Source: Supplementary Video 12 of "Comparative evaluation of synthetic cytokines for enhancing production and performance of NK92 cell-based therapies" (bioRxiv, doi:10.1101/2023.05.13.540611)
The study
NK92 is a human natural killer-like cell line being developed as an off-the-shelf cancer therapy. The authors transduce it with different synthetic cytokines and compare growth and activity against K562, a human blood cancer cell line.

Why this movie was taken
It is one of a set of co-culture killing assays, one per NK92 line. Here the NK92 carry 3xFLAG-tagged decoy-resistant IL18 (DR18) without an added signal peptide. They were kept without IL2 for 1 day, then mixed with K562 at about 3 NK92 per K562. K562 express mScarlet-I (red); the NK92 vector carries mNeonGreen (green); DAPI in the medium (blue) is used as a dead-cell stain. The colour assignment is inferred from the filters listed; red and blue together look magenta. Single panel, 10x objective, 25 frames over 4 h by the printed clock (about 10 min apart; the methods state imaging every 5 min). No scale bar. The white boxes are not explained.

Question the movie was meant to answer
What happens to the K562 and NK92 cells over 4 h together, and does DAPI signal change in either?

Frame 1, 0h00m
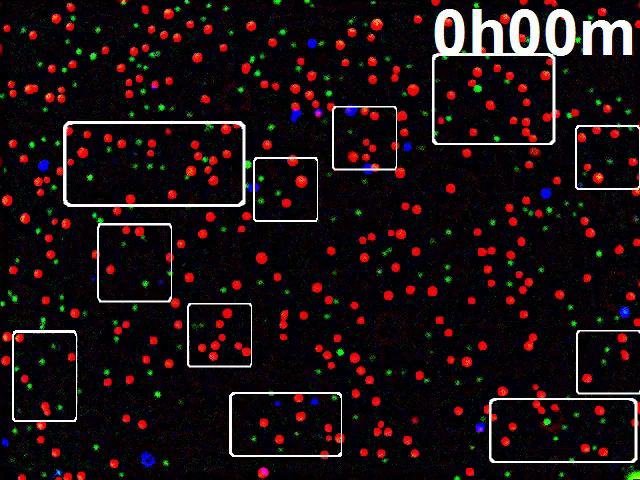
NK92 effector cells and K562 leukaemia targets have just been mixed, and most targets are still intact. K562 display almost no MHC class I, so they give little inhibitory signal to NK cells. From other work, an NK cell that binds such a target forms a synapse and releases perforin and granzymes. The target's membrane then becomes leaky, either directly or late in apoptosis, so DAPI can reach its DNA and soluble mScarlet-I can escape.

NK92 normally depend on IL2, which these cells have lacked for a day. The test is whether their own DR18, an IL18 that escapes the IL18-binding protein decoy, goes along with killing. IL18 normally acts through MyD88 and NF-κB to strengthen NK responses. Without an added signal peptide, how much DR18 leaves the cell is uncertain.

K562 are round, evenly filled with mScarlet-I and mostly separate, with few obvious NK92 contacts. NK92 appear as smaller, dimmer mNeonGreen cells and do not visibly outnumber K562 three to one; some probably express too little reporter to see. A few scattered cells are already DAPI-positive. Most of these lack either reporter, so their identity is unclear, but a few overlap mScarlet-I and are probably dead or dying K562. This is the starting background of death, too early to credit to NK92 attack.

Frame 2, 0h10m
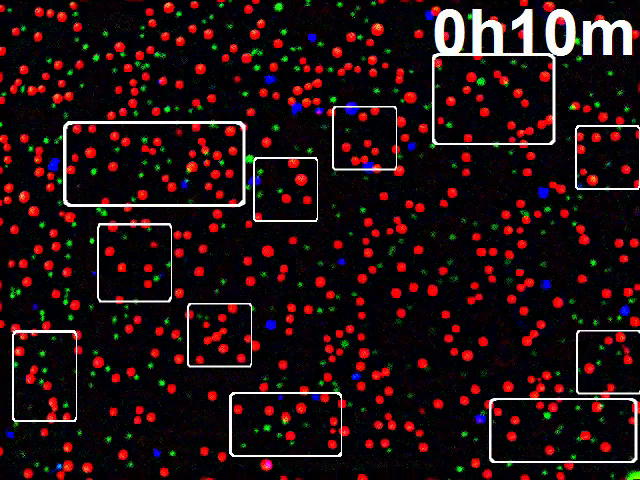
K562 and NK92 are still settling out of suspension, so the two populations are only now coming within reach of each other. Many more mScarlet-I-filled K562 are in view than ten minutes ago, along with some extra NK92. That is far too fast for division, since K562 take about a day to double. The opening frame therefore undercounted the cells, and the visible ratio is not yet a reliable measure of the mix.

Several new DAPI-positive cells also appear, mostly without either reporter and away from obvious NK92. They probably sank into view already dead, although loss of a reporter after lysis could look the same. In the large group at upper left, one lies beside faint mNeonGreen, which could be a dying NK92 or a chance neighbour.

Nearby, an NK92 now seems to press against a large K562. That target keeps its mScarlet-I and excludes DAPI, as nearly all K562 do, so there is no clear sign of killing yet.

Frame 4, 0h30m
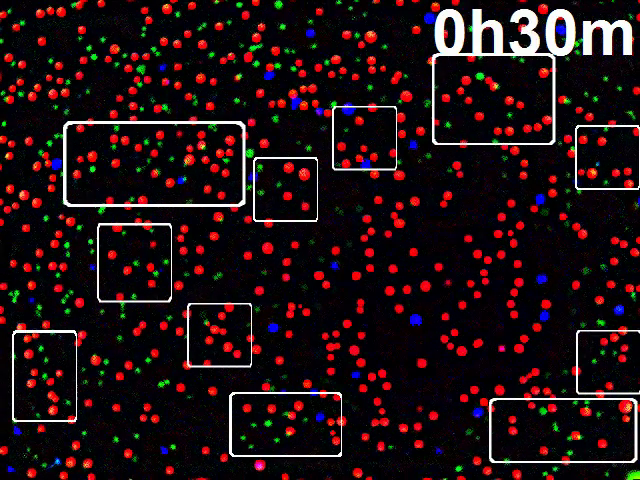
The two populations are still mixing, and K562 killing has barely begun, if at all. Nearly all K562 keep their mScarlet-I and exclude DAPI. In the box nearest the right edge, mNeonGreen overlaps a K562 throughout the interval, probably an NK92 lying on it. That target stays intact, so contact alone has not opened its membrane.

Just above that target, a small mNeonGreen cell gains DAPI signal, suggesting a dying NK92. IL2 withdrawal or handling stress could explain this, and an overlapping dead cell cannot be excluded.

Other new DAPI-positive cells appear beside intact K562 rather than replacing them, so they probably drifted or settled into view already dead. One small mScarlet-I and DAPI double-positive cell is a candidate dead K562, but I cannot trace it to a healthy one.

Right of centre, most NK92 fade from view with no matching rise in DAPI, while K562 remain and shift in groups. Fluid movement or defocus explains this better than mass NK92 death.

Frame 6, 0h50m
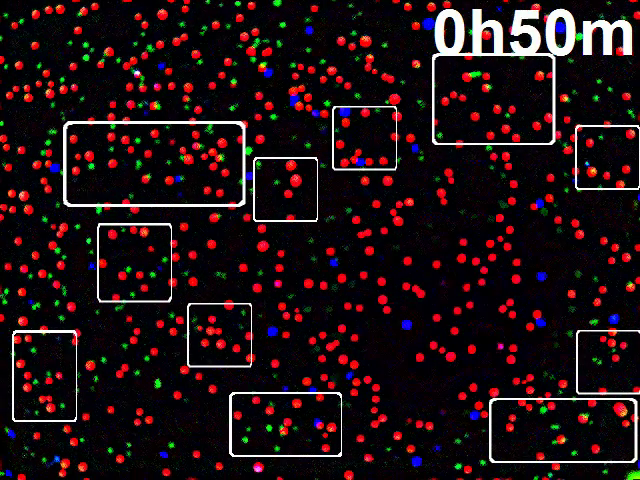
Killing of K562 may now be starting, but only in isolated cells. The strongest candidate is above the large upper-left box, where an mNeonGreen cluster overlaps a K562 at 0h40 and the same spot carries mNeonGreen, mScarlet-I and DAPI by 0h50. This order fits an NK92 binding a target whose membrane then opens, probably through perforin and granzymes, but at this resolution the dead cell could be either partner.

Two other K562 appear to be dying without a visible NK92 attached. One near the centre turns DAPI-positive while keeping mScarlet-I; another, already dim at 0h30, loses most of its remaining mScarlet-I and shows faint DAPI, as expected if cytosol leaks out. Spontaneous death, an earlier hit or an NK92 too dim to see could explain these.

Near the lower edge, a new DAPI-positive cell was a defocused ring at 0h40, supporting dead cells settling into view. The suspected dying NK92 near the right edge remains DAPI-positive, while most K562 stay intact.

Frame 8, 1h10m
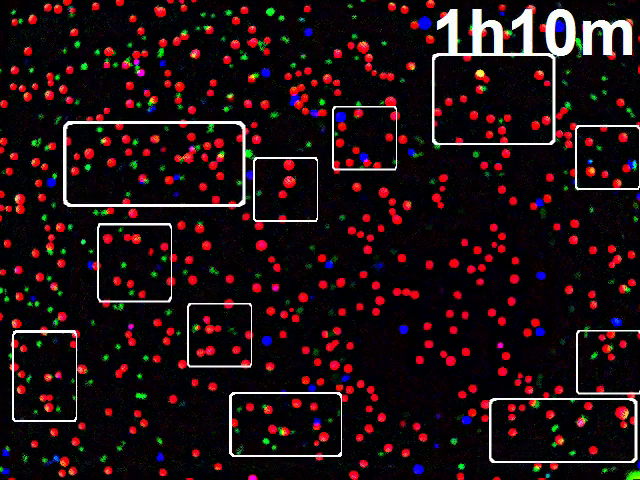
K562 lysis after NK92 contact is now seen most clearly above the large upper-left box. The triple-positive spot there separates by 1h00 into a small mScarlet-I and DAPI double-positive cell and a K562 with an NK92 lying on it, and that K562 still excludes DAPI. Ten minutes later it is strongly DAPI-positive with its mScarlet-I still in place, so its membrane probably opened within that interval, as perforin would do. The NK92 remains beside it.

In the lower-right box, a target already overlapped by mNeonGreen shows DAPI by 1h10, though the overlying NK92 could be the dying partner. In the lower-left box, a K562 turns DAPI-positive by 1h00 while keeping mScarlet-I, so it too is probably newly permeable.

In the box below the clock, an NK92 comes to overlap a K562 almost completely, yet strong DAPI stays out. This may be a conjugate before lysis, or two stacked cells.

In the centre, nearly all K562 shift but remain intact. Few NK92 are seen there, but they were visible earlier and faded without DAPI, so undetected NK92 are likely and the intact targets say little about whether killing needs NK92. A DAPI and mNeonGreen double-positive cell near the right edge may be a dead NK92.

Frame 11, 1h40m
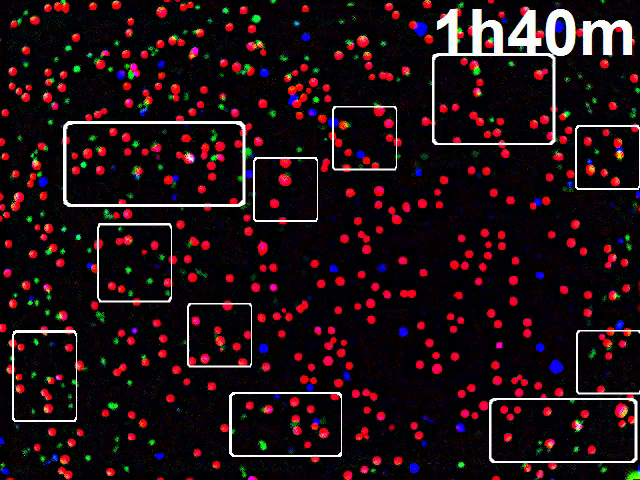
The K562 lysed above the large upper-left box now appears to empty its cytosol. It became strongly DAPI-positive by 1h10, and its mScarlet-I then falls to about a quarter by 1h40 while DAPI stays high. Dye reaching DNA first and soluble protein escaping over the next half hour is what a failing membrane would allow. In the same cluster, a second K562 overlapped by mNeonGreen at 1h10 becomes strongly DAPI-positive by 1h30, so NK92 there have probably hit at least two targets. In the lower-right box, the earlier triple-positive candidate brightens in DAPI.

The triple-positive spot in the upper-left box is weaker evidence, because a DAPI-positive cell was already beside that K562 cluster. In the box below the clock, the near-complete overlap separates into neighbouring cells without clear lysis. A K562 just below that pair, with an NK92 held at its edge, takes up DAPI to about three times the typical K562 level, a possible slower hit.

Nearly all K562 also gain a faint DAPI tinge, about double its level at 0h10, including where no NK92 is visible. The medium between cells does not brighten, so dye is probably entering the cells; this is too uniform to be one-by-one killing. A large DAPI-positive cell in the centre first appears as a faint ring, suggesting a dead cell settling.

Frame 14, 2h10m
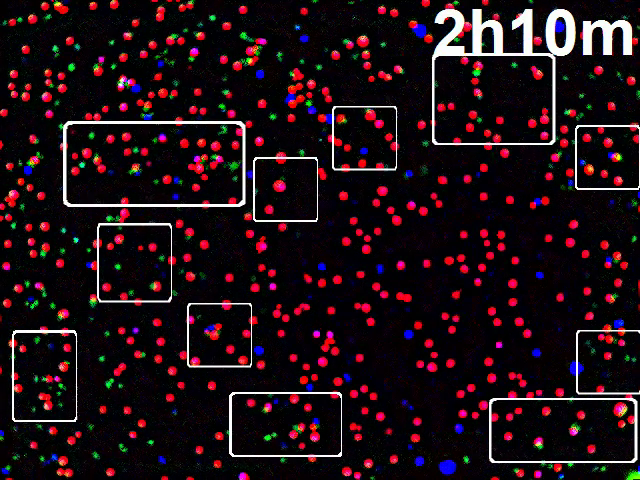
More K562 are losing membrane integrity, one at a time, and some clearly without a visible NK92 attached. In the upper-left box, a K562 overlapped by mNeonGreen at 1h40 appears to be the one that turns strongly DAPI-positive by 1h50 and stays so, keeping its mScarlet-I. This again fits contact followed by perforin-mediated opening. The nearby triple-positive spot now looks more like a dead K562 than my last note allowed, because mScarlet-I and DAPI stay together as the cluster rearranges.

Below the small box beside it, a K562 becomes irregular, with mScarlet-I-filled lobes at its edge and some DAPI signal. That resembles apoptotic blebbing, which granzymes or an intrinsic death program could trigger. Near the centre, two adjacent K562 brighten in DAPI while retaining mScarlet-I. With no NK92 seen on any of the three, an earlier hit, a dim killer or spontaneous death remain possible.

Most K562 are still intact.

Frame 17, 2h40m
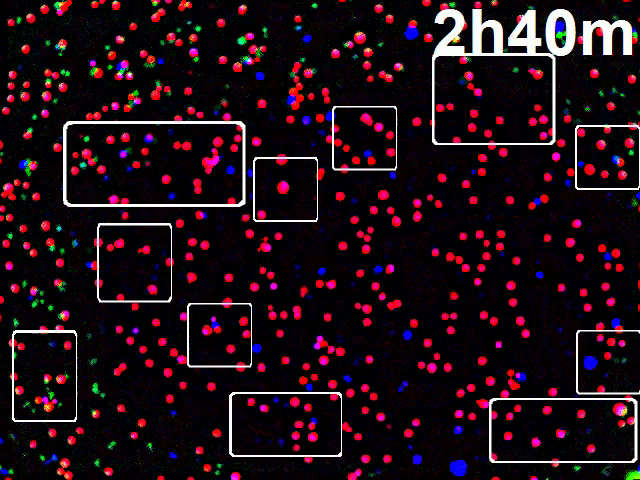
NK92 are probably still killing K562 one at a time, but their apparent disappearance from much of the field is not a wave of NK92 death. Between 2h20 and 2h30, roughly a third of the visible NK92 lose mNeonGreen across a broad zone spreading out from the centre, mostly without strong DAPI. Loss this abrupt and regional points to uneven focus or detection; NK92 carrying only the control vector fade from the same region at the same clock time in their own movie.

Two contacted K562 open in this interval. In the large upper-left box, a K562 with an NK92 at its side turns DAPI-positive between 2h20 and 2h30, and its mScarlet-I has begun to fall by 2h40. That fits a membrane opened by perforin, with protein leaking out more slowly than dye enters. Just below the same box, a K562 with mNeonGreen against it at 2h20 carries about twice as much DAPI by 2h40, still full of mScarlet-I. Both contacts preceded the dye, but overlap at this resolution leaves the killer unproven.

To the right in the box, DAPI-tinged K562 pull into a tight clump, perhaps gathered by NK92 no longer detected, or by dying cells sticking together. The faint tinge keeps rising across nearly all K562, most of which still hold mScarlet-I.

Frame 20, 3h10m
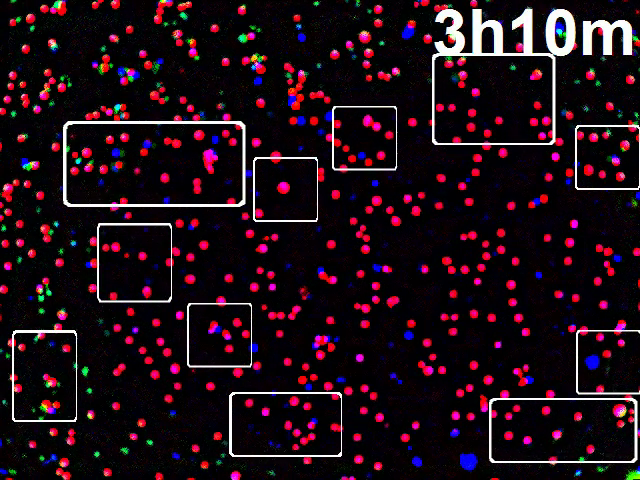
Two more dead K562 empty their cytosol, and the delay after dye entry differs between them. In the large upper-left box, the K562 that became strongly DAPI-positive at 2h30, with an NK92 beside it, loses about three quarters of its mScarlet-I by 2h50, only 20 minutes later. Its DAPI-positive neighbour, which took up dye by 1h50, loses most of its mScarlet-I only between 2h40 and 3h10, more than an hour after entry. Membrane damage therefore probably ranges from a large breach to small, slowly widening leaks. Some reporter-free DAPI-positive cells in the field are likely spent K562 rather than cells that settled already dead.

Near the left end of that box, an mNeonGreen cell among K562 carries DAPI throughout this interval, as it has since about 1h40, and keeps its mNeonGreen. It may be an NK92 becoming leaky slowly, after IL2 withdrawal or handling, or an NK92 lying over another DAPI-positive cell.

Between them, an NK92 overlaps a K562 at 2h50 and fades from view at 3h00, yet that target shows no strong DAPI by 3h10, so contact is not quickly lethal. Weak DAPI in it cannot be judged, because K562 beside very bright dead cells look darker than others. The DAPI-tinged clump loosens, then tightens again. Most K562 remain mScarlet-I-filled.

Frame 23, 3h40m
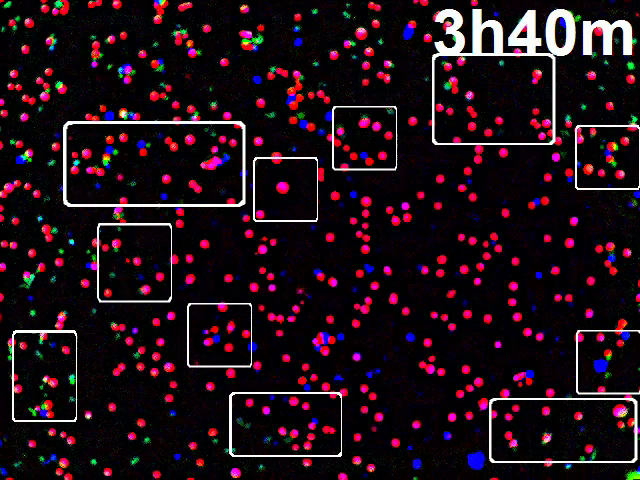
One K562 that had been permeable to DAPI for at least an hour now bursts. Just above the large upper-left box, this target gained DAPI gradually and was already strongly positive by 2h30 while staying full of mScarlet-I; between 3h30 and 3h40 it loses almost all its mScarlet-I and leaves a larger DAPI-positive body. A slow leak ending in sudden rupture fits a cell dying by apoptosis that finally loses its membrane, although a swap with a dead neighbour remains possible. NK92 sit in the adjoining cluster, but none is clearly fixed to this target, so the original hit is not identified.

Just below the box, a K562 with an NK92 visible at its side is also DAPI-positive, as it has been since about 2h40, and neither brightens steadily nor empties. Two targets with similar DAPI can therefore follow very different courses.

mNeonGreen cells reappear in several areas where they had faded, supporting a detection problem rather than mass NK92 death. One signal, overlapping DAPI, lies against the DAPI-tinged clump, so an NK92, possibly dying, may help hold those K562 together.

At the box's left, an NK92 again overlaps the K562 that shows no strong DAPI, so repeated or prolonged contact need not open the membrane. Most K562 remain mScarlet-I-filled.

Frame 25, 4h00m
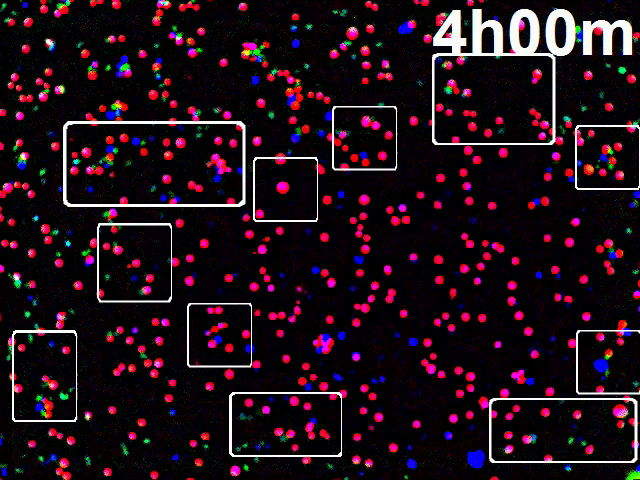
By 4 h, clear K562 lysis is still sparse, and this interval brings more regrouping around damaged cells than new killing. Above the large upper-left box, the emptied K562 stays DAPI-positive with almost no mScarlet-I, consistent with permanent lysis. The triple-positive signal beside it resolves into NK92 and a K562 still holding mScarlet-I, so it was probably overlap. Inside the box, at left, the long-overlapping NK92 and K562 partly separate, and that target shows no strong DAPI: a prolonged contact without visible lysis.

Just below the box, the K562 touching an NK92 remains strongly DAPI-positive at much the level it had at 2h40 and keeps its mScarlet-I. It is a killing candidate from that earlier rise, not a new one now. The DAPI-tinged clump loosens and regathers, and another near the centre tightens around DAPI-positive bodies, perhaps through adhesion between dying cells or undetected NK92.

Over 4 h the typical K562 has gained about four times its opening DAPI signal, a gradual shift of the whole population, while only a few become strongly positive and fewer still empty. Some NK92 probably leak too, but most K562 keep mScarlet-I. This movie alone cannot show whether DR18 drives the deaths.

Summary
NK92 kill by touch: from other work, they form a synapse with targets such as K562, which display almost no MHC class I, and release perforin and granzymes. Membrane damage then lets DAPI in and mScarlet-I out. The first 30 minutes mainly brought cells into view, and some dead cells were present from the start. The clearest sequence lies above the large upper-left box: an NK92 overlapped a K562 that still excluded DAPI at 1h00, DAPI flooded it by 1h10, and its mScarlet-I fell to about a quarter by 1h40. Inside that box, contacted K562 became strongly DAPI-positive by 1h50 and by 2h30; the second lost most of its mScarlet-I within 20 minutes, the first only after more than an hour. Another K562 held DAPI and mScarlet-I together from at least 2h30, then emptied between 3h30 and 3h40. Others died without a visible NK92. Meanwhile nearly every K562 slowly gained a fainter DAPI signal. mNeonGreen faded regionally and partly returned, pointing to detection rather than mass NK92 death. By 3h10 to 4h00, NK92 and K562 had gathered into mixed clusters, often with DAPI-positive cells. Most K562 still held mScarlet-I.

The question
The movie answers this partly. Strong DAPI signal rises in some K562 one at a time, sometimes after NK92 contact: about 5% of measured K562 carry it throughout the cell at 4h00, against almost none at 0h10. A few mNeonGreen cells also gain DAPI, one from 0h30 and one gradually from about 1h40, but overlap makes NK92 death only probable. Settling cells, unstable mNeonGreen detection and stacking at 10x prevent a reliable death rate or effector ratio. In the companion K562-only movie, K562 gain almost no DAPI over 4 h; with NK92 carrying the control soluble-cytokine vector, strong DAPI appears in about 3% and the faint rise is as large. The deaths therefore probably depend on NK92, but nothing here assigns them to DR18. Each condition is one field, and dye or display settings may differ.

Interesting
First, the faint DAPI signal in K562 rises about fourfold over 4 h, steadily and across the population, equally where NK92 are visible and where they are not, while the medium between cells stays dark. It is absent with K562 alone, equally strong with control-vector NK92, and weak with IL15-expressing or signal-peptide DR18 NK92. A diffusible product of some NK92 cultures may make membranes leakier, or wells may differ in dye. I am confident of the rise, not its cause. K562 in NK92-conditioned medium at matched dye would test it; a low threshold would overcount death.

Second, protein loss follows dye entry after very different delays: about 20 to 30 minutes in two K562, over an hour in two others. The fast cases may be large membrane breaches and the slow ones apoptosis ending in rupture. In other work, perforin doses that admit granzymes can leave targets excluding propidium iodide (PMC3171411), so DAPI may also miss early hits. Confidence is moderate. A caspase reporter in K562, with perforin-deficient NK92, would separate these.

Third, apparent contacts end differently: one target took up DAPI within 10 minutes, but another K562 was repeatedly overlapped by an NK92 from 2h50 to nearly 4h00 without strong DAPI. NK92 may differ in activation or granule content; in other work most resting primary NK cells failed to kill K562 at all (PMC4820656). Stacking remains possible, so confidence is low. Confocal imaging with a degranulation reporter would test this.

